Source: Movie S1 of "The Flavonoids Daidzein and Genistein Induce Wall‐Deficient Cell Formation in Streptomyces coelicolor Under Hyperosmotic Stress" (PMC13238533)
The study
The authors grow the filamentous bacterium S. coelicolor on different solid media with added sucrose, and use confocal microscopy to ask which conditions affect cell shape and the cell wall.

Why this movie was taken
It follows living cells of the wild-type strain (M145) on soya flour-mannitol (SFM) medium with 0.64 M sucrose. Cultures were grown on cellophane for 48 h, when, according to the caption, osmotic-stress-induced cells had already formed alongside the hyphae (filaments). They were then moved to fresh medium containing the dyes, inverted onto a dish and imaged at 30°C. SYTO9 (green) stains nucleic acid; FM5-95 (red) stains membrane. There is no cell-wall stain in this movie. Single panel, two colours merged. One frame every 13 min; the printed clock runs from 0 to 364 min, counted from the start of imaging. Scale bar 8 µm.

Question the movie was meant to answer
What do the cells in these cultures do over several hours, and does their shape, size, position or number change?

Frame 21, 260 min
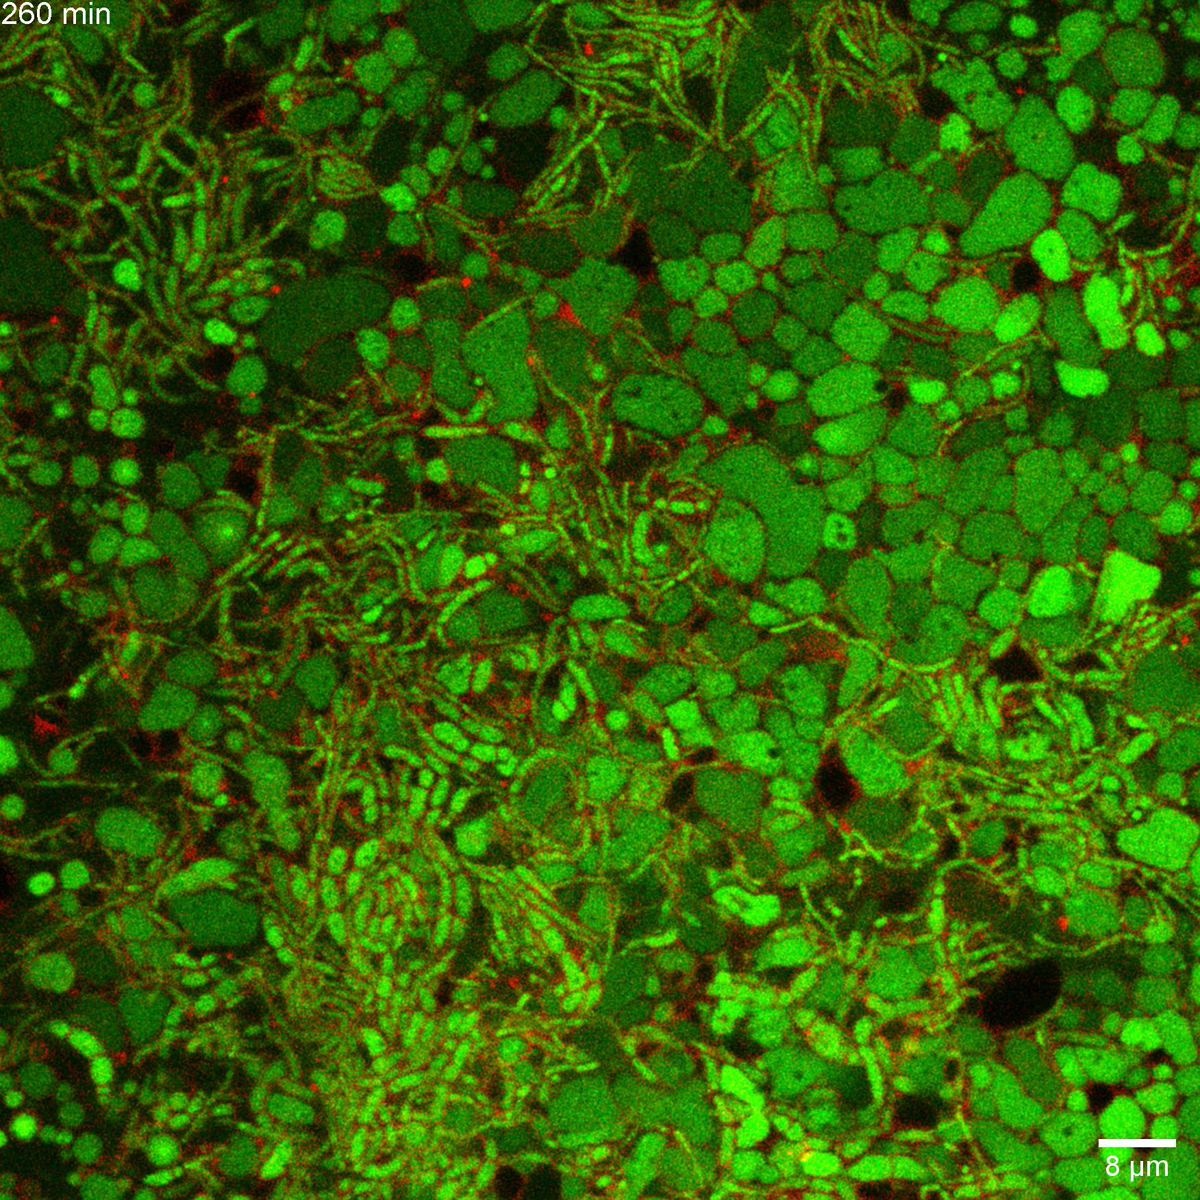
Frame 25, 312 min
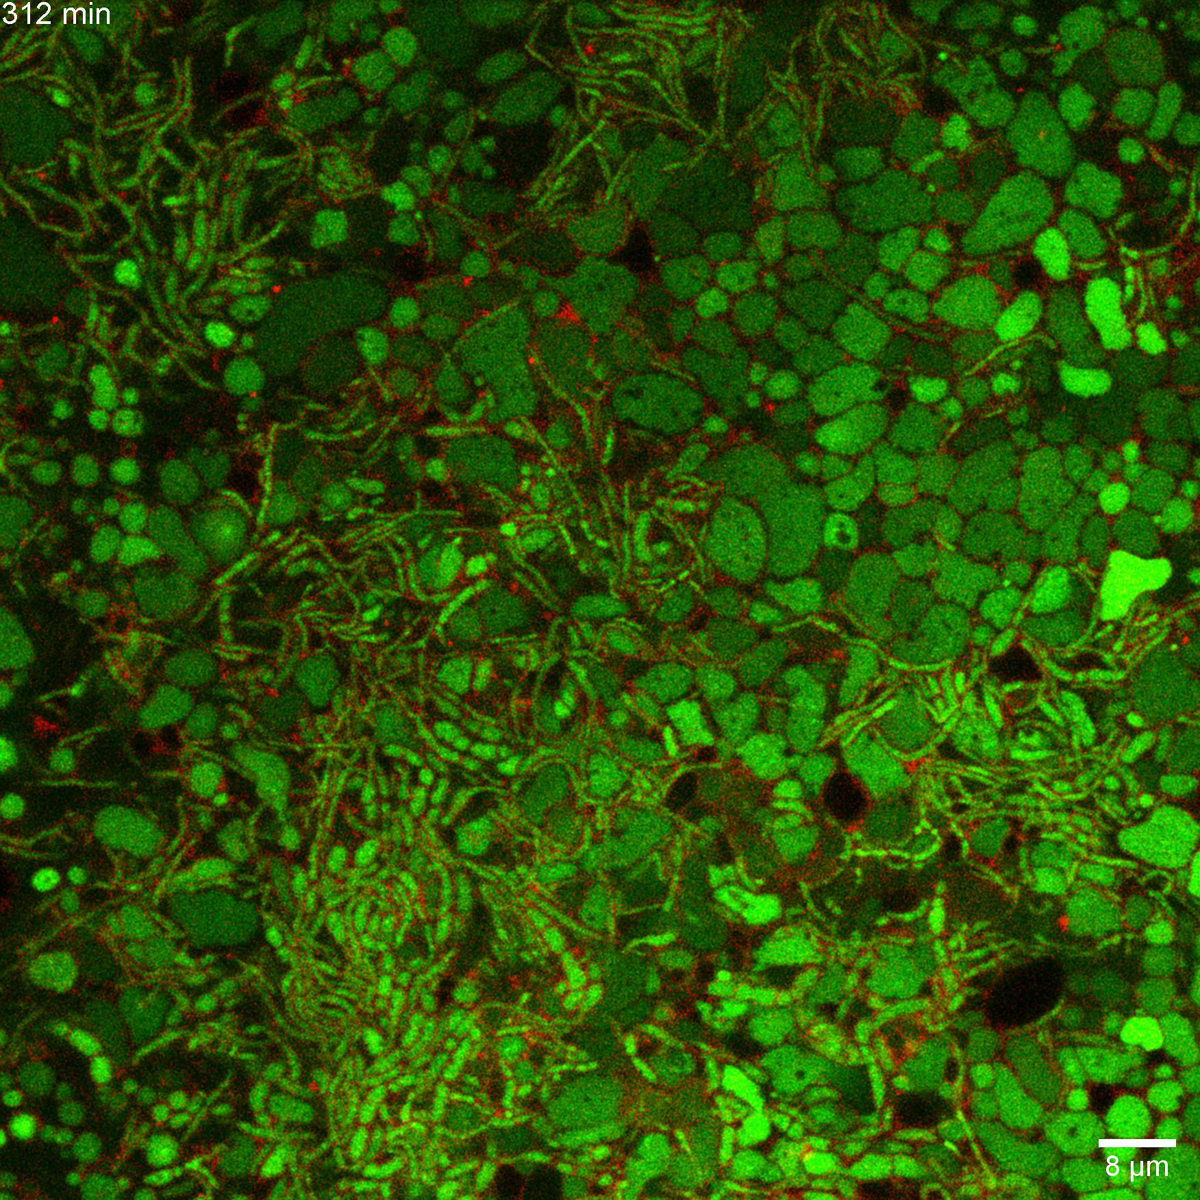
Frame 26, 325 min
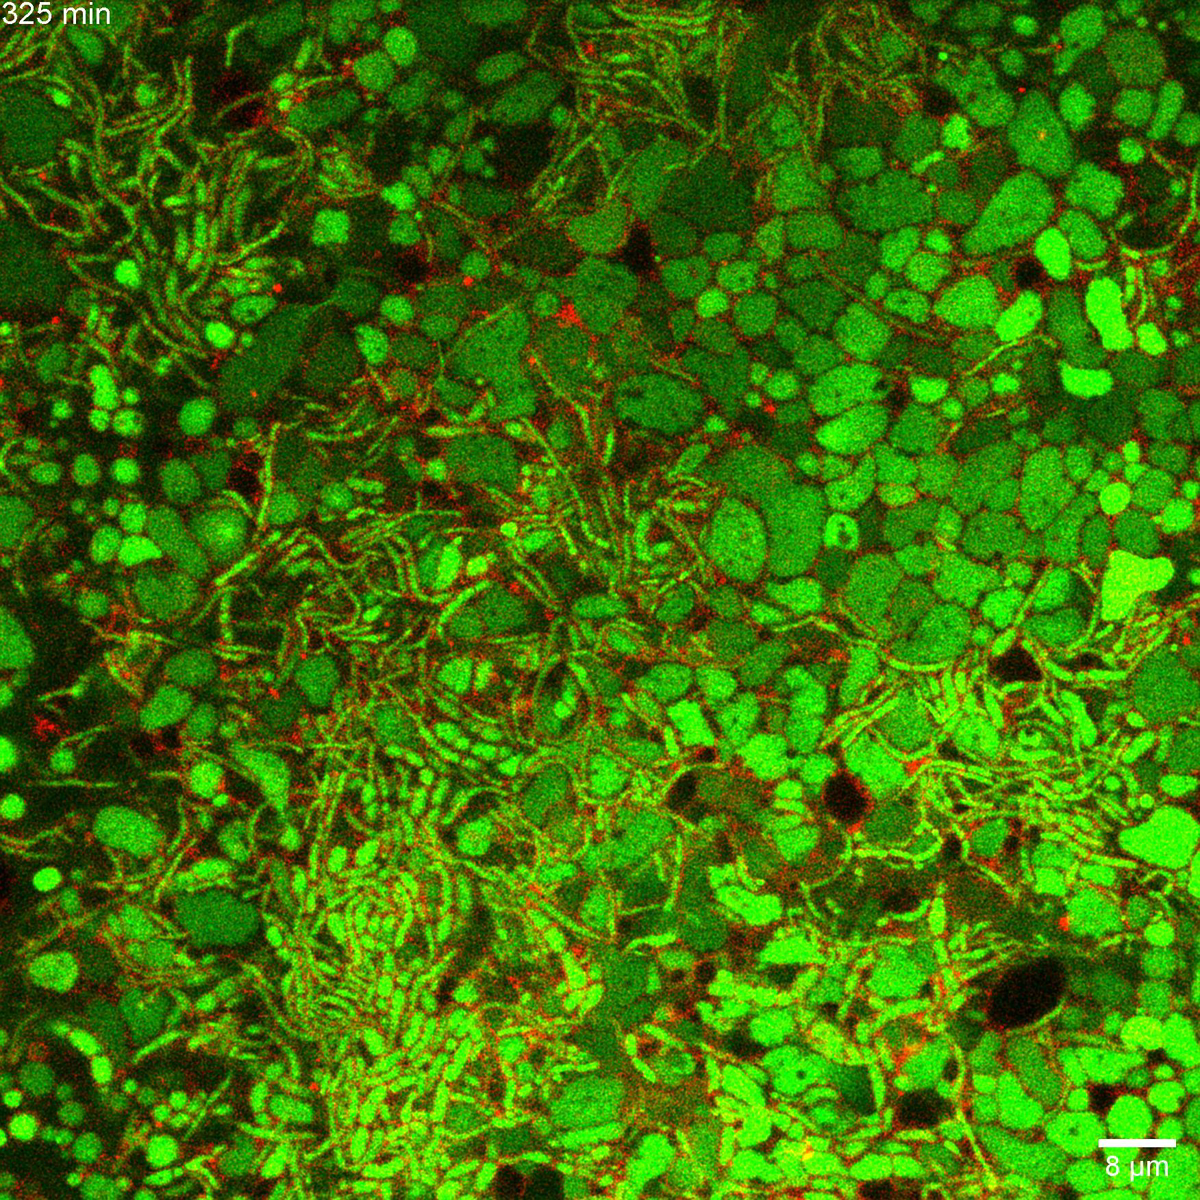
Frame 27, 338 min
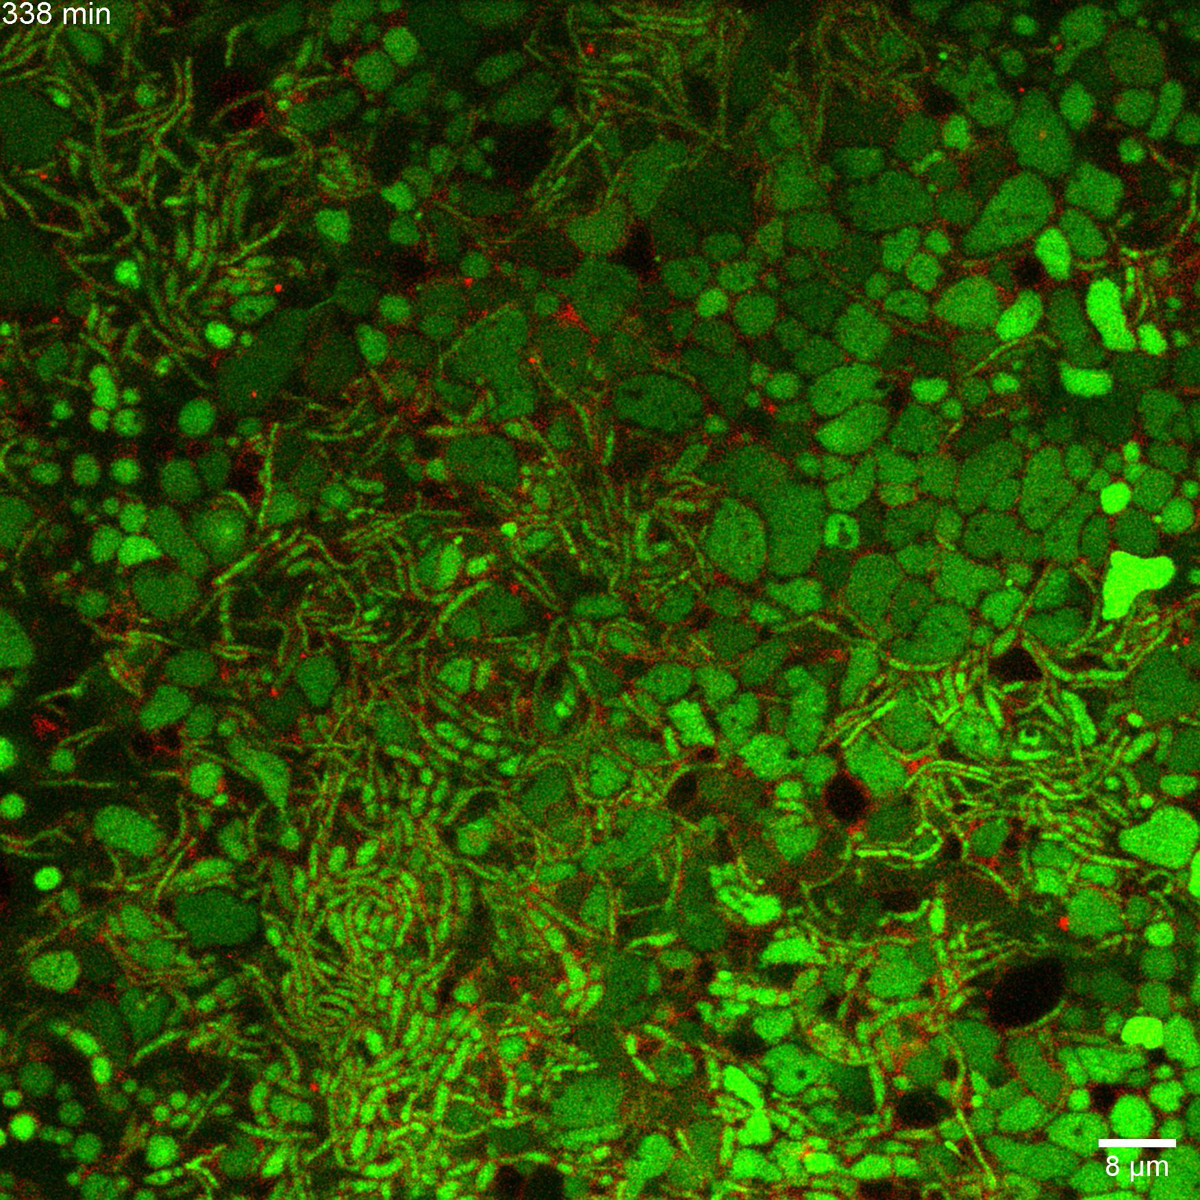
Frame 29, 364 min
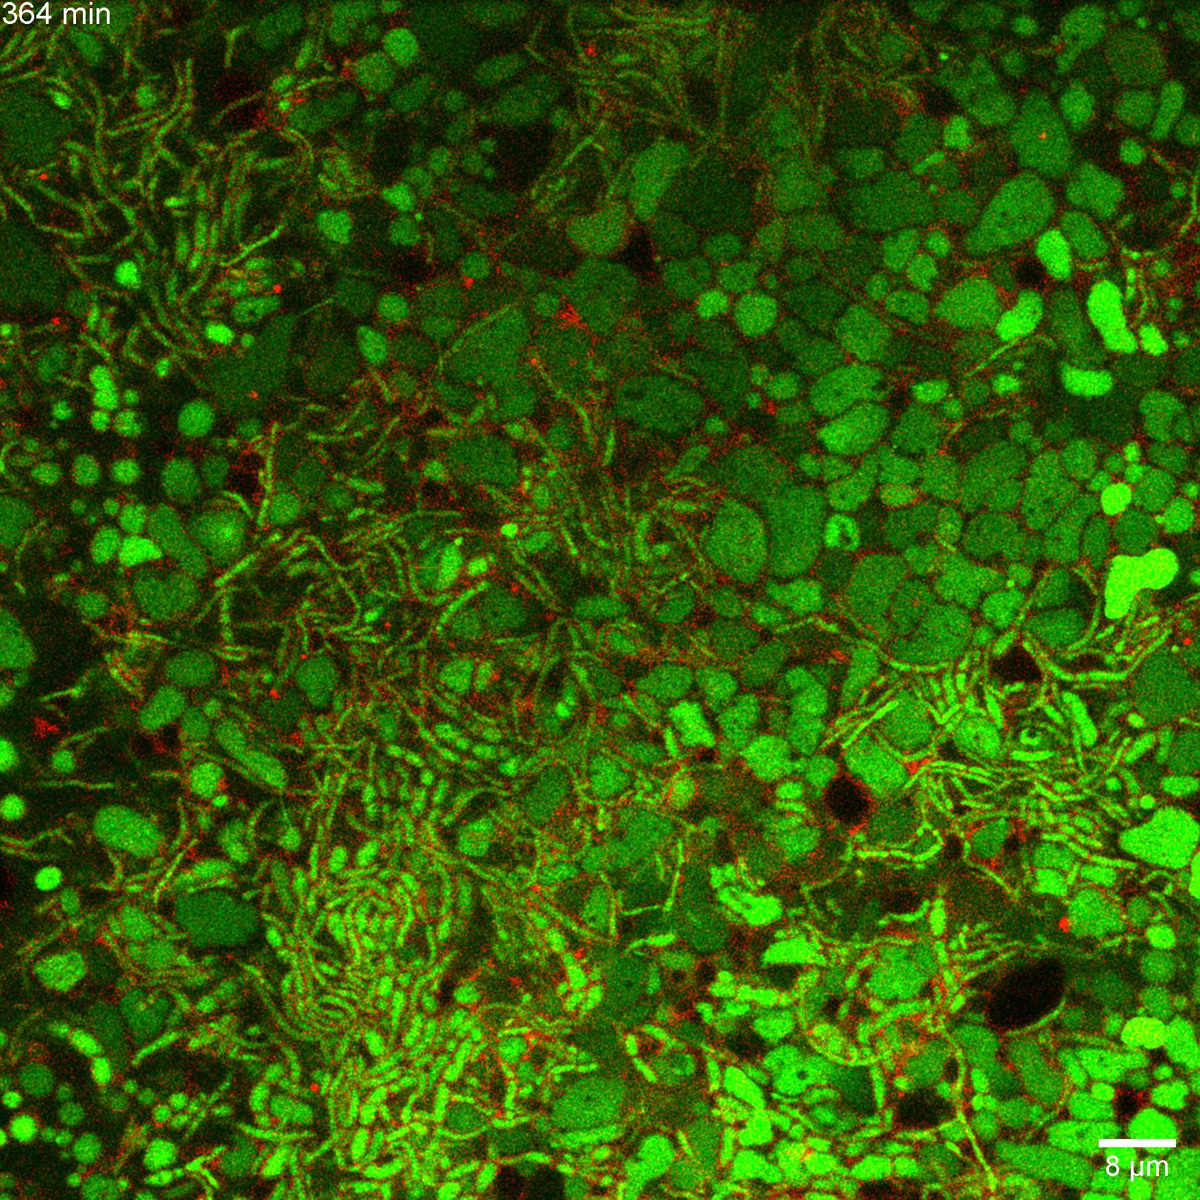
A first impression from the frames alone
Large swollen cell moves abruptly and stays tethered to a small companion by a SYTO9-positive strand. Frames: between 312 and 325 min the large cell shifts by several micrometres. A small body of similar SYTO9 level is left behind, joined by a thin strand that lasts to 364 min. Established knowledge: wall-deficient bacteria can split by mechanical scission and keep membrane tubes between the products. Inference: this may be proliferation or fragmentation of a wild-type stress-induced cell without a division ring, driven by crowding. The shift falls in the same step as a field-wide brightening, so an acquisition or handling disturbance could have triggered or exaggerated it.

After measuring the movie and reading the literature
Swollen bacterium separates, leaving a thread-linked body
In one cell of one movie, a large swollen Streptomyces cell shifts several micrometres within 13 minutes and ends up joined by a thin thread to a small body where its end used to lie, an event the authors already show and call division.

What was not tested comes first. No z-stack, photobleaching, wall stain on this cell or follow-up of viability exists, and the paper has no second movie. Three checks did not help the reading: the membrane dye gives no clear peak on the strand (z 1.4-2.5), brightness does not tell the small body from an unrelated neighbour, and section area falls from 81 to about 67-70 µm2.

The event itself, in one cell of one movie, is real. A dim, bean-shaped swollen cell stays in place in frames 13-25. At frame 26 it has moved; its centroid shifts about 7 µm, partly because its right end is lost, and a bright round cell in its path moves 6.5 µm. Nearby patches move by at most 0.3 pixel, and the brightening is a one-frame gain of about 1.36. The new arrangement persists.

A small body is left inside the old outline. A green strand well above its surroundings (z 4.2-6.9) joins it to the large cell in all four later frames. Before the move, the green signal shows no partition across the future neck, while the same test finds a real cell boundary (minimum/median 0.83-0.92 against 0.69-0.75). I therefore favour separation of one cell into two linked bodies (about 70%). A separate body plus a hypha remains possible (about 22%), since cells often enter and leave this plane: of eight abrupt changes viewed, most are appearances or disappearances and only this one leaves a strand.

The cause is untested. Passive tearing while sliding (about 40%) fits the pushed neighbour and single step; active division (about 30%) also fits. The small body does not grow measurably in 39 min (15.8 to 16.8 µm2 at one threshold, within threshold error), which is too short to decide. The first reader's crowding and missing division ring are inferences that the movie cannot test.

The source paper already prints this cell in Fig. 1d, marking both bodies and the strand, and counts 3 of 137 cells as dividing L-forms. Of the two dividing cells marked there, I could confirm a strand in one. Figures 4, 5 and S1 show sizes and abundances only. The nearest independent work, on Listeria L-forms, shows the same kind of tethered products with proven continuity; Bacillus, actinomycete and protoplast papers show related tubes or tethers.

What is left is a caution: a single abrupt separation with a displaced neighbour does not by itself show reproduction. Minute-scale z-stacks, photobleaching and following the fragments would decide. The finding is already in print, so interest is low.

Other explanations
1. Autonomous L-form division (authors' reading), about 30%. For: tethered products, L-form precedents. Against: no growth of the small body in 39 min, which is too short to settle it; no viability test.
2. Separate pre-existing body, or one brought into the plane, plus a hypha or residue as the strand, about 22%. For: single plane; cells entering or leaving the plane are common (6 of the 8 viewed jumps look like appearance or disappearance); brightness does not identify the parent; a faint filament runs just above. Against: small body inside the old outline with no boundary dip; strand ends on both bodies.
3. Field-wide handling disturbance, about 5%, and acquisition artefact or focus change alone, about 3%. Against: still surroundings, one-frame gain, lateral neighbour movement. An unseen local trigger is not excluded.
Explanation 1 and the passive reading are two causes of the same 70% event.

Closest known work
Nearest: PMC13238533 (opened; source), same cell, strand and frames, called L-form division.
Nearest independent: PMC5123018 (opened, passages), Listeria L-forms stay linked to external vesicles by elastic membranous tubes, cytoplasmic continuity shown by photobleaching. Same shape; here continuity is untested.
PMC6279842 (opened, passages): actinomycete L-form-like strains M1 and M2 proliferate by vesiculation, blebbing and tubulation; mutants after long stress, not wild type at 48 h.
PMC7434903 (opened, passages): Bacillus L-forms, fine membrane tubes, confinement improves growth and division; microfluidic channels.
PMC10963365 (opened, passages): Gram-positive protoplasts form tethered dumbbells, reproduction more efficient on a shaker; but those authors attribute the static-culture splitting to internal causes.
PMC12402492: search result only, not opened.
Left as new: only the measurements (one-step shift, pushed neighbour, no growth of the small body) and the caution they give about calling this division; no new phenomenon.

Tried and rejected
Brightness match as evidence of shared origin: withdrawn; the earlier close match came from imperfect masks, and clean discs show a 6-8% difference in 3 of 4 frames and an unrelated neighbour that matches equally well. 
'Similar jumps elsewhere' narrowed: of the 7 other changes viewed, about 6 are cells appearing or vanishing and 1 (frames 12-13) is a lateral shift; none leaves a strand. 
Watershed areas of the large cell leaked; replaced by hand outlines in frames 25 and 27, uncertain by perhaps 10% (my estimate). 
Stage drift, field-wide disturbance and gain change as causes: not supported. 
Red-channel septum test: neck maxima 1.38-1.63 against 1.66-1.93 at the control boundary, weakly separated, so only the green test is relied on. Neither septum test rules out a partition outside the imaged plane.

